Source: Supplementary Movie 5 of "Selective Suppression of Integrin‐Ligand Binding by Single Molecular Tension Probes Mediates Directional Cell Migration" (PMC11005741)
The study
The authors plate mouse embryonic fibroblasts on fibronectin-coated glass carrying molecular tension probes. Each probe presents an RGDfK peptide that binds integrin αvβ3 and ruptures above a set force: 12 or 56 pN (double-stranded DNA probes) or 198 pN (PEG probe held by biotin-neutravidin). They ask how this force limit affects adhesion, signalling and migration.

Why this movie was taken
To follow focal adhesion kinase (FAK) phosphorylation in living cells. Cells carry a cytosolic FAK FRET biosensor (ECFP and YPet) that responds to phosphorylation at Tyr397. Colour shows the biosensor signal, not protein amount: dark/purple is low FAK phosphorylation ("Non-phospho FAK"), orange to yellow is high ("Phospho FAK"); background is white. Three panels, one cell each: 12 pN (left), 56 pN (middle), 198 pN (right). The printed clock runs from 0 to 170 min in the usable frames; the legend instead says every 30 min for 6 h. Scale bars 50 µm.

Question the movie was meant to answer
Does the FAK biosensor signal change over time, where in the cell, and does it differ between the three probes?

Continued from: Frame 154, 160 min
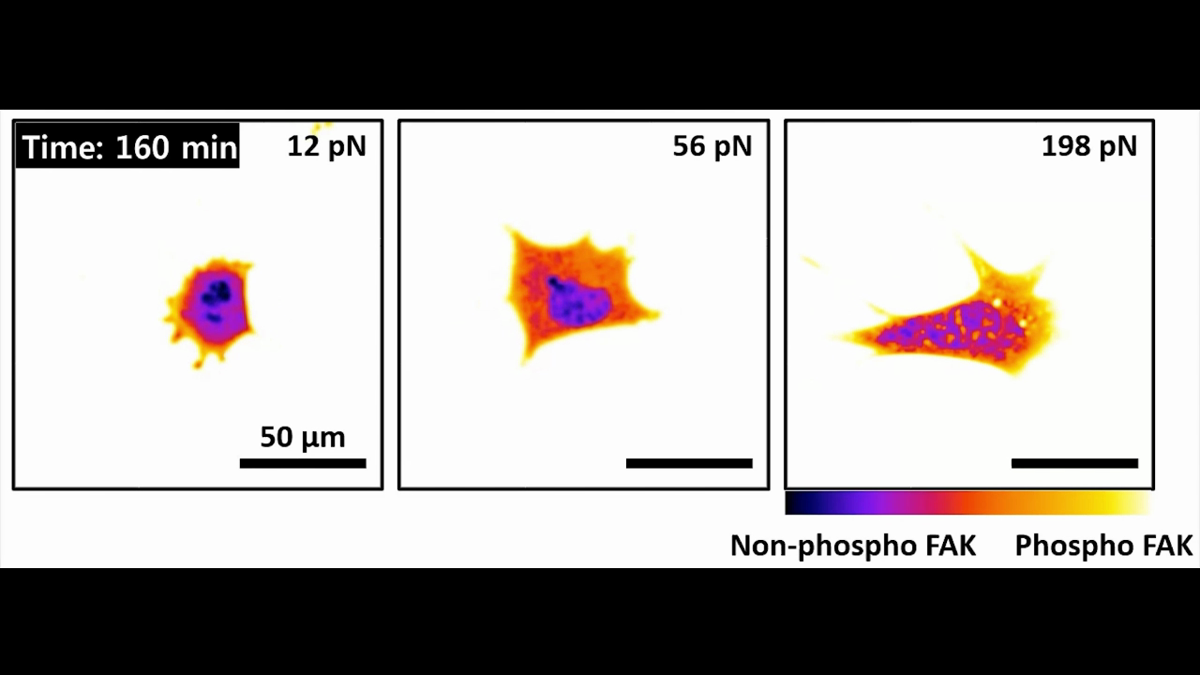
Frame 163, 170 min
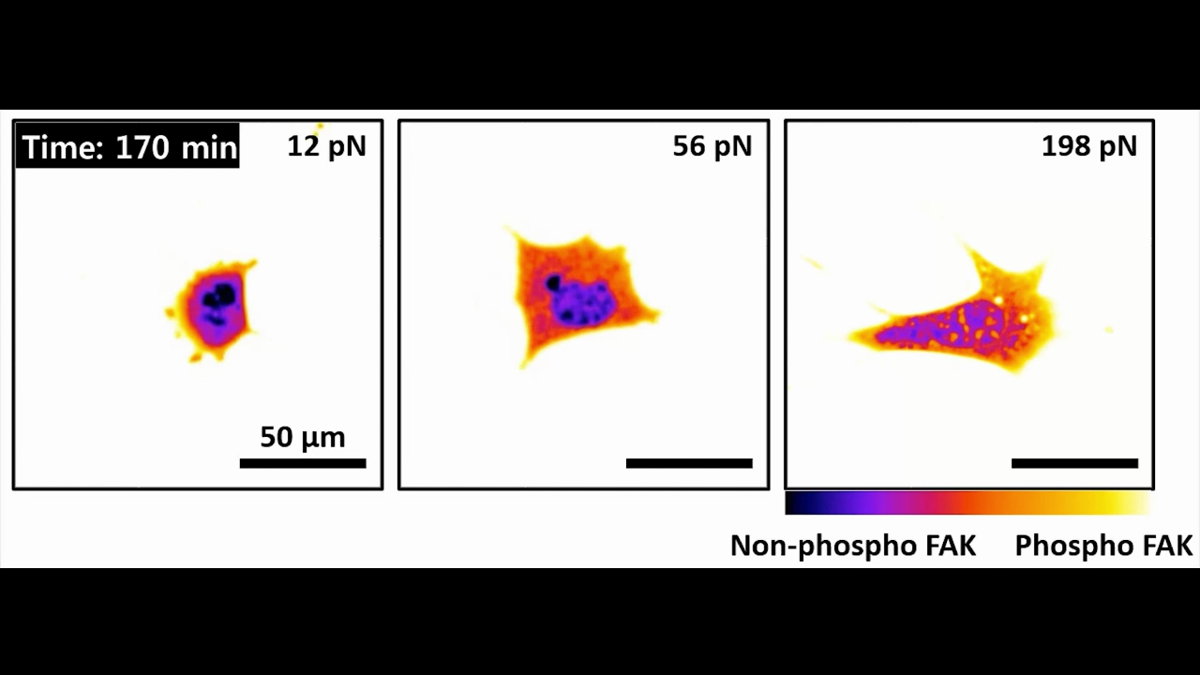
The 198 pN cell keeps its polarised shape and creeps toward its broad end: the taper's tip draws in by only about 2 µm, losing a small side spike and smoothing its outline, while the horned margin opposite advances by 1-2 µm. This modestly strengthens the case for the broad end as the front, with actomyosin probably shortening the rear, but it is not a clear tail release. High FAK phosphorylation fills the region behind the broad margin, where the rounded lobe has not returned. The body keeps the higher signal it reached at 160 min, with little further rise.

The 56 pN cell's trailing margin draws in by 2–3 µm and its low centre moves slightly toward the held side corner, continuing its slow drift. A dark round spot beside that centre enlarges to several micrometres while surrounding FAK signal stays high. Its identity is open: it reads opposite to the pale, vacuole-like spots of the 198 pN cell, so it could be a thick lump of cytoplasm or an organelle, and need not mean local FAK inactivation.

The 12 pN cell retracts most of its side spikes, leaving their tips as detached-looking beads, perhaps still attached by thin tethers. One corner spike lengthens by about 2 µm and the taut side persists. Its dark interior spots also enlarge, but high signal remains confined to the rim, without spread.

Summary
Fibroblasts test their substrate by extending protrusions, anchoring them through integrins and pulling with actomyosin. In other work, loaded, clustered integrins promote FAK phosphorylation at Tyr397, which supports adhesion turnover and protrusion. Here the probes cap the force on each αvβ3-RGD bond, while fibronectin offers other holds.

The 12 pN cell extended and lost spikes throughout 170 min without forming a sheet; its body widened only from about 26 to 34 µm. Its body signal roughly doubled by 30 min and then fluctuated, still low, with peaks near 30, 70, 90 and 120 min. One taut side persisted from about 130 min.

The 56 pN cell probed until about 40 min, then spread between tips to about 73 µm by 80 min. High signal filled its growing cytoplasm, and its centre moved about 12 µm from 100 min while one anchored tip held its place.

The 198 pN cell lengthened fastest, from about 44 to 68 µm in 40 min, with high signal in advancing ends. It was not imaged from 50 to 70 min and returned displaced. It reached about 80 µm and polarised by 150 min, consolidated its broad end at 160 min and crept slightly toward it by 170 min.

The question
The movie answers partly. The biosensor signal changes over time and differs in pattern among these three cells. In the 12 pN body it rises early from very low to low, then fluctuates. In the 56 pN cell the cytoplasm stays high (about 0.5 of the display scale) and the centre low (about 0.2-0.3); the whole-cell rise comes mainly from more high-signal cytoplasm around that centre. In the 198 pN cell high signal concentrates at the protruding ends, and the interior stays about as low as the 12 pN body until 150 min, then recovers at 160 to 170 min.

The 56 pN cell, not the 198 pN cell, has the most uniformly high cytoplasm, so body signal does not simply rise with force limit. The high rims, about 2 µm wide, are not evidence: the background is drawn at the high end of the scale, and in Movie 7, with the same colours on a dark background, rims read low instead. One cell per probe, starting differences, cell thickness, a rise shared by all three cells at 30 min, and usable frames ending at 170 min prevent a general conclusion. The paper's Movies 4 and 8 also show 12 pN cells staying compact, so weak spreading at 12 pN recurs; the 56 pN cell in Movie 4 spreads with broad sheets, so slender arms may be peculiar to this cell.

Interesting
First, the 12 pN cell's FAK signal rises and falls with little spreading. Weak adhesions may repeatedly form, signal and rupture, but focus, ratio noise or shared imaging changes could contribute. Confidence is low. Image many cells at one-minute intervals with paxillin and probe-rupture reporters, plus a Tyr397-mutant sensor.

Second, high signal fills the 56 pN cytoplasm but stays nearer the ends in the 198 pN cell. An intermediate limit might favour widespread adhesion turnover, while stronger anchors localise signalling. The pattern is clear in these cells; the cause is uncertain, because thin cytoplasm distorts ratios (PMC8418531) and a cytosolic sensor diffuses away from adhesions. Adhesion-targeted FAK sensors exist (PMC4935953). Compare many cells using one of these with a volume marker, a FAK inhibitor and phospho-Tyr397 staining.

Third, the 198 pN cell's rounded low-signal lobe fades at 140 min, returns at 150 min and is gone at 160 and 170 min, as the adjacent margin advances. Thick cytoplasm may flatten and supply the spreading front. A vacuole is less likely, because the pale, vacuole-like spots in this cell read high. The changes are clear, but the lobe's identity is not. Use 3D imaging with membrane, nuclear and fluid-uptake dyes, and block macropinocytosis.

